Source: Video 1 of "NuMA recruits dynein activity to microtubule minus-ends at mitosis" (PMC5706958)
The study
The authors use laser ablation and live imaging in mitotic mammalian cells to ask how the motor dynein and its partners, including dynactin and NuMA, are positioned on spindle microtubules. Cutting a kinetochore-fiber (k-fiber, the microtubule bundle attached to a chromosome) creates new microtubule minus-ends inside the spindle.

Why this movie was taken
It follows dynactin in a PtK2 (rat kangaroo kidney) cell before and after one k-fiber is cut. The cell expresses GFP-Arp1A, a dynactin subunit (green); microtubules are labelled with siR-tubulin dye (red). No other perturbation is stated. Single panel, one spinning-disk confocal slice, imaged at 30 °C. 'X' marks the ablation site, the arrowhead the new minus-ends, and '*' the plus-end of the cut k-fiber. Clock in min:s, with 00:00 the first frame after ablation; it runs from -00:55 to 01:55. Frames were typically taken every 7 s before and 3.5 s after ablation; playback was corrected to a constant rate, so some frames repeat. Scale bar 5 µm.

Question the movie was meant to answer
How are the dynactin signal and the cut k-fiber distributed in the spindle over time, before and after ablation?

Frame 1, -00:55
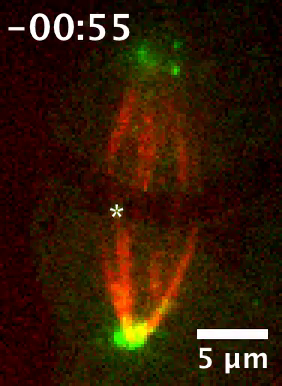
This PtK2 cell has built a bipolar spindle that looks metaphase-like and is still uncut. Its k-fibers, labelled by siR-tubulin, run from two poles toward a dark midzone where the unlabelled chromosomes presumably sit. Each k-fiber's plus-ends attach at a kinetochore, and most of its minus-ends lie near the pole. The fiber to be cut ends at the asterisk, and it converges with its neighbours into a tight focus at the nearer pole.

From other work, dynein walks toward minus-ends. With dynactin and NuMA, it can carry one microtubule's minus-end along another, gathering the ends into a pole against forces that would splay them.

GFP-Arp1A reports dynactin here, and it is strongly concentrated at that focused pole, with a weaker patch along the neighbouring k-fiber. The opposite pole shows only diffuse signal and a few puncta, probably because much of it lies outside this single slice. Little signal stands out along the middle of the target fiber.

Polar enrichment alone cannot separate binding to minus-ends from transport to the pole or association with centrosomes. Cutting the k-fiber creates minus-ends away from the pole, testing whether dynactin gathers there, how quickly, and whether the severed fiber then moves.

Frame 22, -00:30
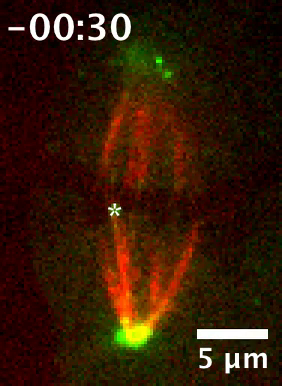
The spindle holds a steady, force-balanced shape over these 25 s. The target k-fiber still runs unbroken from its plus-end to the focused pole at nearly constant length, and the neighbouring fibers stay gathered there. Tubulin is probably still turning over and fluxing poleward within these fibers, but their near-continuous siR-tubulin label cannot show it.

Dynactin remains concentrated at this pole, while its finer distribution changes. The weaker patch on the neighbouring k-fiber fades gradually, so it was not a fixed feature of that bundle. Dynactin may have moved into the pole or unbound, or that stretch of fiber may have tilted out of the slice.

At the opposite pole, dynactin puncta shift and the diffuse patch dims. They could be moving dynactin-carrying particles, but the sampling is too sparse to track each one.

The middle of the target fiber still gathers no distinct dynactin, giving a low baseline for the cut.

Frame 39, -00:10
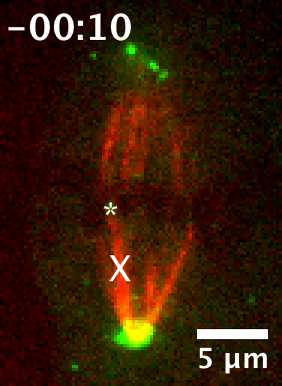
The spindle is still intact and the target k-fiber uncut: tubulin stays continuous on both sides of the X, which marks only the planned ablation site. The k-fiber's length hardly changes, and its plus-end shifts sideways by only a few tenths of a micrometre, alongside the plus-end of the neighbouring fiber, so the spindle is probably flexing slightly. The site lies about halfway along the fiber. A cut there should leave a chromosome-attached stub of roughly 4 µm, with its new minus-ends well clear of the pole's strong dynactin signal.

Dynactin remains packed at the focused pole and forms no distinct spot at the target site. At the opposite pole, the diffuse signal gives way to sharper puncta, including a newly distinct one, and faint puncta also appear outside the spindle. These may be dynactin-carrying particles, or structures drifting into the thin slice. Their changes show that dynactin's signal can vary without a cut, so any later recruitment must be judged by its position and persistence at the new minus-ends.

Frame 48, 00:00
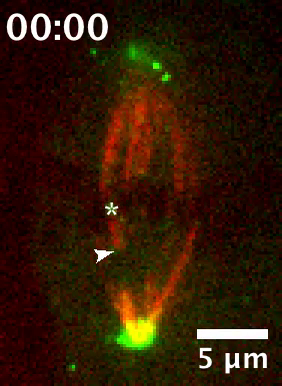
The laser has severed the target k-fiber, leaving a stub of about 3 µm attached to its chromosome and a shorter stump at the pole. The gap of roughly 2.5 µm lies around the targeted site. It probably combines laser damage with rapid loss of tubulin from the pole-side stump: in PtK2 cells the pole-side piece, with its new plus-ends, depolymerizes, while minus-end disassembly on the ablated k-fiber falls to about zero [PMC10348741]. One frame cannot separate the two.

The cut was not confined to one bundle. The fiber that ran alongside the target on its outer side loses most of its tubulin signal over the same stretch, leaving a dim fragment beside the stub, so it was probably severed or bleached too. The short fiber on the inner side has also dimmed, through collateral damage, bleaching or a focus change. The long fiber beyond it still reaches the pole.

The chromosome-attached plus-end has barely moved, and the stub keeps nearly its original direction, so no recoil or poleward pull is evident yet.

Dynactin stays packed at the pole but forms no distinct spot at the new minus-ends. This is effectively time zero for recruitment: the ends exist, but detectable dynactin has not yet gathered there.

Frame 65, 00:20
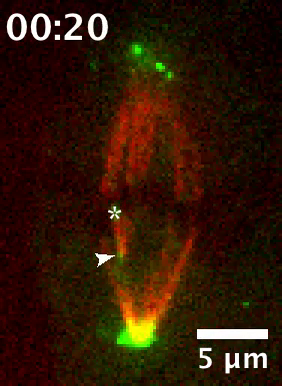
Dynactin is beginning to gather on the newly made minus-ends, far from its usual concentration at the pole. A faint GFP-Arp1A spot appears there by about 10 s, stays weak at 15 s, and is clearer at 20 s on the poleward tip of the stub. Its position and persistence favour binding at or near minus-ends over simple accumulation at centrosomes, though delivery along neighbouring microtubules remains possible. In other work, NuMA helps recruit dynactin to such ends.

The stub keeps its length of about 3 µm, so its minus-ends are not shortening detectably. It has shifted poleward by only about 0.3 µm, no more than earlier wobble, so transport is not yet evident.

Pole-side microtubules reach toward the stub between 10 and 15 s, narrowing the gap to about 1–1.5 µm. They may be regrowing or swinging into the slice, and could give dynein a track. Dim dynactin signal now lies in that gap, possibly an early connection.

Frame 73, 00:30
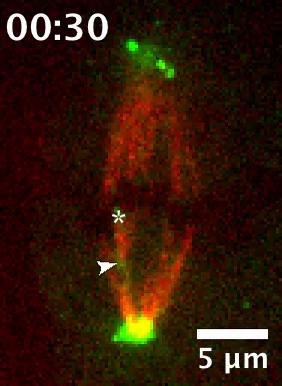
The severed stub has probably begun moving poleward, carrying its chromosome attachment with it. Between 20 and 30 s, its minus-ends move about 0.5 µm closer to the pole and its plus-end follows by about 0.3 µm, mostly before 25 s. The plus-end of the long intact fiber on the other side of this half-spindle barely moves, which argues against simple drift of the whole spindle. The stub lengthens by a few tenths of a micrometre at most, so its approach does not come from shortening. The pole itself moves about 0.2 µm toward the equator, more than it did along this axis before the cut. The steps are still small, and their direction must persist to be convincing.

Dynactin holds its level at the new minus-ends through 30 s, and by then it also spreads poleward from them. At 30 s a faint strand containing tubulin and some dynactin joins the tip to the pole-side microtubules, nearly closing the gap. Probably, dynein–dynactin at the minus-ends is engaging these microtubules and walking along them, though overlap by chance within the slice remains possible.

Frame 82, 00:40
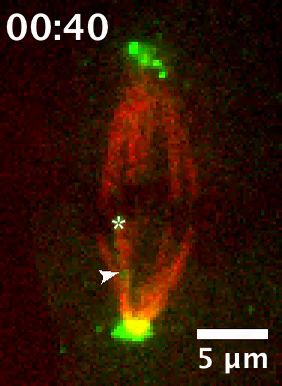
The spindle keeps drawing the severed stub and its pole together, so the transport suspected at 30 s now looks real. The minus-ends advance another 0.6 µm or so, and the plus-end follows by about 0.4 µm, mostly after 35 s. The long intact fiber's plus-end hardly moves, but the pole continues toward the equator, by about 0.35 µm along the spindle axis since 20 s. The stub now measures about 3.5 µm between its marked ends, so it is being carried and perhaps slowly growing rather than depolymerizing; ablated k-fibers in PtK2 regrow at about 0.85 µm/min [PMC10348741]. From 20 to 40 s its minus-ends average roughly 3.5 µm/min, about six times the 0.55 µm/min poleward flux measured in intact PtK2 k-fibers [PMC10348741], so flux alone is unlikely to explain it.

Tubulin now runs almost continuously from the tip to the pole, and the dim outer neighbour, probably damaged by the same cut, converges close to the minus-ends. These microtubules probably serve as tracks for dynein. Dynactin at the opposite pole brightens from 35 s, so the spindle is probably tilting through the slice, and part of the pole's apparent advance may be projection.

Dynactin remains weak at the tip and extends poleward along this connection without building up. That fits a small population of motor complexes pulling at the minus-ends, but does not prove they generate the force.

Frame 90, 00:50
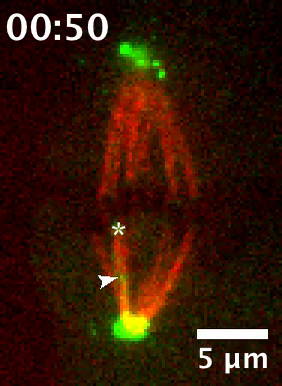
The cell is still carrying the severed stub poleward, a little more slowly. Its minus-ends and plus-end each advance about 0.4 µm in 10 s (2–2.5 µm/min), and the stub keeps its length of about 3.5 µm. Matched movement at both ends strengthens the case that the fiber and its kinetochore attachment are being pulled as one unit. The long intact fiber's plus-end stays put, and the dim fiber beside the stub hardly moves poleward, so the pull is not shared by the whole half-spindle. The probable sister k-fiber's plus-end also stays almost still, so the gap between the two widens from about 1.1 µm at 20 s to 2 µm. The pull is probably stretching the centromere, though the sister's identity is uncertain.

The pole also keeps moving toward the stub. Since 20 s it has advanced about 0.5 µm toward the equator and a similar distance sideways, and its axial movement along the spindle before the cut was only about 0.1 µm. A reaction to the pull could do this, but so could tilting of the spindle in the slice.

The stub now lines up closely with the microtubules leading to the pole, as if drawn straight along its track. GFP-Arp1A is clearer from the tip along this connection than at 40 s. Dynactin thus still accompanies the minus-ends, though some of this signal may sit on the track itself, in transit to the pole.

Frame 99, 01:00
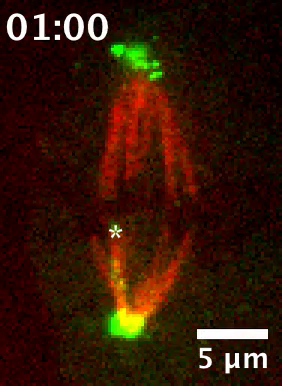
The severed stub is easing off after its fast transport, as it merges with the microtubules leading to the pole. Its two ends advance together by only about 0.2 µm up to 55 s, then the plus-end stalls. The pole moves another 0.3–0.4 µm toward the stub, so the two are still closing the distance between them: the marked minus-ends were about 5.7 µm from the pole's centre at 20 s and 3.2 µm at 55 s, with roughly 0.7 µm or more of that probably contributed by the pole. A mutual pull would fit. Dynactin at the opposite pole brightens strongly over the same seconds, however, so tilt of the spindle into the slice could account for part of it. By 60 s tubulin is continuous from the stub to the pole, so its minus-ends cannot be located by tubulin alone.

Dynactin on the fiber is now the brightest it has been since the cut. It forms a clear patch at the minus-ends at 55 s, then resolves into several puncta over roughly 2 µm. The most poleward one fits the advancing minus-ends. Those nearer the chromosome may mark staggered minus-ends within the bundle, or complexes travelling along it, perhaps from the kinetochore. Dynactin has therefore kept building up as the stub was transported, but it is not confined to one tip.

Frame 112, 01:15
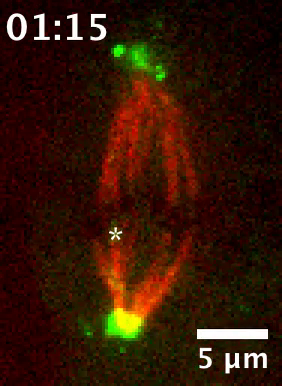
The severed stub has largely stopped moving and now behaves like part of the spindle again. Its plus-end shifts poleward by only about 0.1–0.2 µm in 15 s, against roughly 2.4 µm/min during transport, and tubulin remains continuous to the pole. The pole, which had been moving toward the stub, also comes to rest by 65 s. If the stub is still about 3.5 µm long, its minus-ends have halted some 3 µm short of the pole's centre. Its load is then probably borne through the microtubules linking it to the pole, where the poleward pull may now balance resistance from the sister k-fiber.

The dim neighbouring fiber brightens by 75 s and converges on the stub near the expected minus-ends. It may be re-engaging there, regrowing after damage from the same cut, or returning to the slice.

The dynactin puncta merge into a streak that stays bright through 70 s, then dims noticeably by 75 s, leaving a weaker, blurred patch near this junction. Complexes may have unbound, walked to the pole or left focus. Puncta beside the pole, also seen there at 40–50 s, are distinct again from 70 s. They may be dynactin particles, but nothing shows they came from the stub.

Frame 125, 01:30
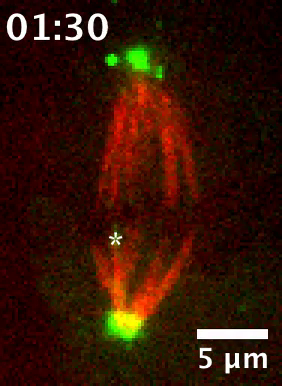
The severed stub stays tied into the pole's microtubules and makes at most a small further move. Its plus-end shifts poleward by about 0.3 to 0.4 µm by 85 s, then stops. The neighbouring fiber's plus-end shifts about as far while the pole stays still, so much of this is probably local movement of this side of the metaphase plate rather than renewed transport of the stub alone.

Dynactin still marks the fiber where the stub and its neighbour converge. It weakens further to 80 s, then is slightly clearer at 85 to 90 s. That patch lies about 3 µm from the plus-end, near where the stub's minus-ends should be, so complexes may remain there and hold the ends against the linking microtubules. Its strength is now close to what this k-fiber carried at the same distance from the pole before the cut, so it may simply be the normal near-pole gradient returning.

At the opposite pole, dynactin consolidates further into a bright mass and one punctum moves about 0.6 µm toward the spindle equator. The k-fibers there have sharpened too, so the pole is probably still tilting into the slice rather than recruiting dynactin. Near the closer pole, the puncta to its side disappear while another sits just beyond it, which fits mobile particles.

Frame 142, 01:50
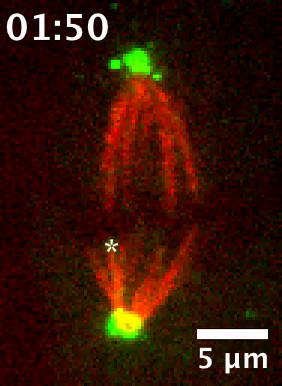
The severed stub's chromosome end moves poleward again, by about 0.5 µm, mostly after 100 s, while the nearer pole hardly moves. The intact fiber's plus-end on the other side of the half-spindle shifts the opposite way by a few tenths of a micrometre, so drift of the whole spindle cannot explain it. The nearest k-fiber in the opposite half-spindle, probably the sister, extends toward the equator by a similar distance, as if its plus-ends were growing while the chromosome pair moved.

This could be renewed pull on the reconnected stub, ordinary chromosome oscillation, or slight tilting of the metaphase plate, since the fiber beside the stub shifts similarly. Tubulin continues unbroken to the pole, so shortening at the stub's plus-end cannot be separated from transport of its minus-ends.

Dynactin at the junction dims to its lowest level since reconnection by 100 s, then partly returns as a small spot at 105 to 110 s, about 3.5 µm from the plus-end, while staying concentrated at both poles. The spot is no stronger than the dynactin this fiber carried near the pole before the cut. With the link intact, a large, steady accumulation there seems unnecessary, though a few complexes could remain undetected. The opposite pole's flanking puncta persist with only small shifts.

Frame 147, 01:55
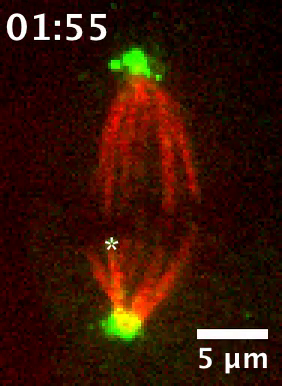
The severed stub's chromosome end stops moving poleward, and its plus-end slips back toward the equator by about 0.15 µm, within ordinary wobble. The renewed movement seen by 01:50 therefore looks more like a brief oscillation or spindle flexing than a second bout of sustained transport. Tubulin still runs unbroken from the stub to the pole, and the neighbouring fiber converges sharply beside it, so the repaired connection is holding against pull from the sister side.

Dynactin keeps a weak patch near the junction, close to the pole's own bright signal and about as strong as this fiber carried there before the cut. It remains dense at both poles. At the opposite pole the main mass now reaches toward one flanking punctum, and a faint punctum appears beside the nearer pole, which fits mobile particles.

Across the movie, dynactin gathered at the new minus-ends before clear poleward movement began, was brightest at 55 to 70 s as the stub rejoined the pole's microtubules, then fell back toward its pre-cut level. This timing fits dynein–dynactin pulling the minus-ends, but without inhibiting the motor, the movie cannot prove it supplied the force.

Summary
This metaphase-like PtK2 spindle balances poleward forces that gather microtubule minus-ends against forces that would splay them. Before the cut, dynactin (GFP-Arp1A) was concentrated at the poles, most strongly at the pole nearer the target k-fiber. The middle of that fiber had no distinct spot.

At 00:00 the laser left a stub of about 3 µm attached to its chromosome, with new minus-ends far from the pole, and probably damaged the fiber beside it. Dynactin appeared faintly at the new ends at about 10 s and more clearly by 20 s. Tubulin nearly bridged the gap by 30 s. From about 20 to 55 s the minus-ends moved poleward at about 3 µm/min, well above the 0.55 µm/min flux of intact PtK2 k-fibers [PMC10348741]. The chromosome end followed at about 2.3 µm/min, so the stub was carried, and lengthened slightly to about 3.5 µm. The long intact fiber's plus-end barely moved, while the pole itself moved about 0.7 µm toward the equator.

By 60 s tubulin ran continuously to the pole, and later movement was small and intermittent. From other work, NuMA binds minus-ends and lets dynein–dynactin carry them as cargo [PMC11812572]. In the study's NuMA-knockout movie, in human RPE1 cells, dynactin is not recruited and the stub is not carried off. The timing here fits, but this movie includes no motor inhibition.

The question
Dynactin started at the poles, then also appeared at the cut fiber's new minus-ends within 10–20 s. It stayed with them as the stub moved, dipped at 35–40 s, was brightest at 55–70 s as several puncta and then a streak, and afterwards fell, with small fluctuations, to about the level this fiber carried near the pole before the cut. It remained concentrated at the nearer pole throughout. The k-fiber went from continuous (−00:55) to severed (00:00), to nearly reconnected and moving (00:40), to joined with the pole (01:15–01:55).

The fiber's behavior is answered clearly. Dynactin's is answered partly: its early recruitment is visible at 20–25 s, but the signal is dim, in one slice of one cell, and the minus-ends are hidden after reconnection.

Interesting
1. The chromosome's centromere may have been stretched by the pull. The gap between the stub's plus-end and the probable sister fiber was about 0.9 µm just after the cut, widened during transport, and reached about 2.4 µm by 60 s, while the sister's end hardly moved. Confidence is low to moderate, since the sister's identity is uncertain and its tip was too faint to measure early in the movie. Labelled kinetochores in 3D would test this.

2. The spindle may have shortened. The dynactin masses at the two poles end roughly 1 µm closer together than at the cut, mostly because the nearer pole moved between 20 and 65 s, as the stub was pulled. Confidence is low for the cause: the farther pole brightened in the same period, so the spindle was probably tilting, and in the study's NuMA movie the poles also end about 1 µm closer, there mainly through the pole away from the cut. Marked centrosomes in 3D, with sham cuts, would test this.

3. Dynactin was brightest as transport ended, then faded. It may keep loading while the stub is pulled, or the stub's dynactin may add to that on the pole's microtubules. Few complexes may suffice to hold the link afterwards, or other crosslinkers may take over. Confidence is moderate for the rise and fall and low for the cause. Photobleaching the junction, or acutely inhibiting dynein after reconnection, would separate these.

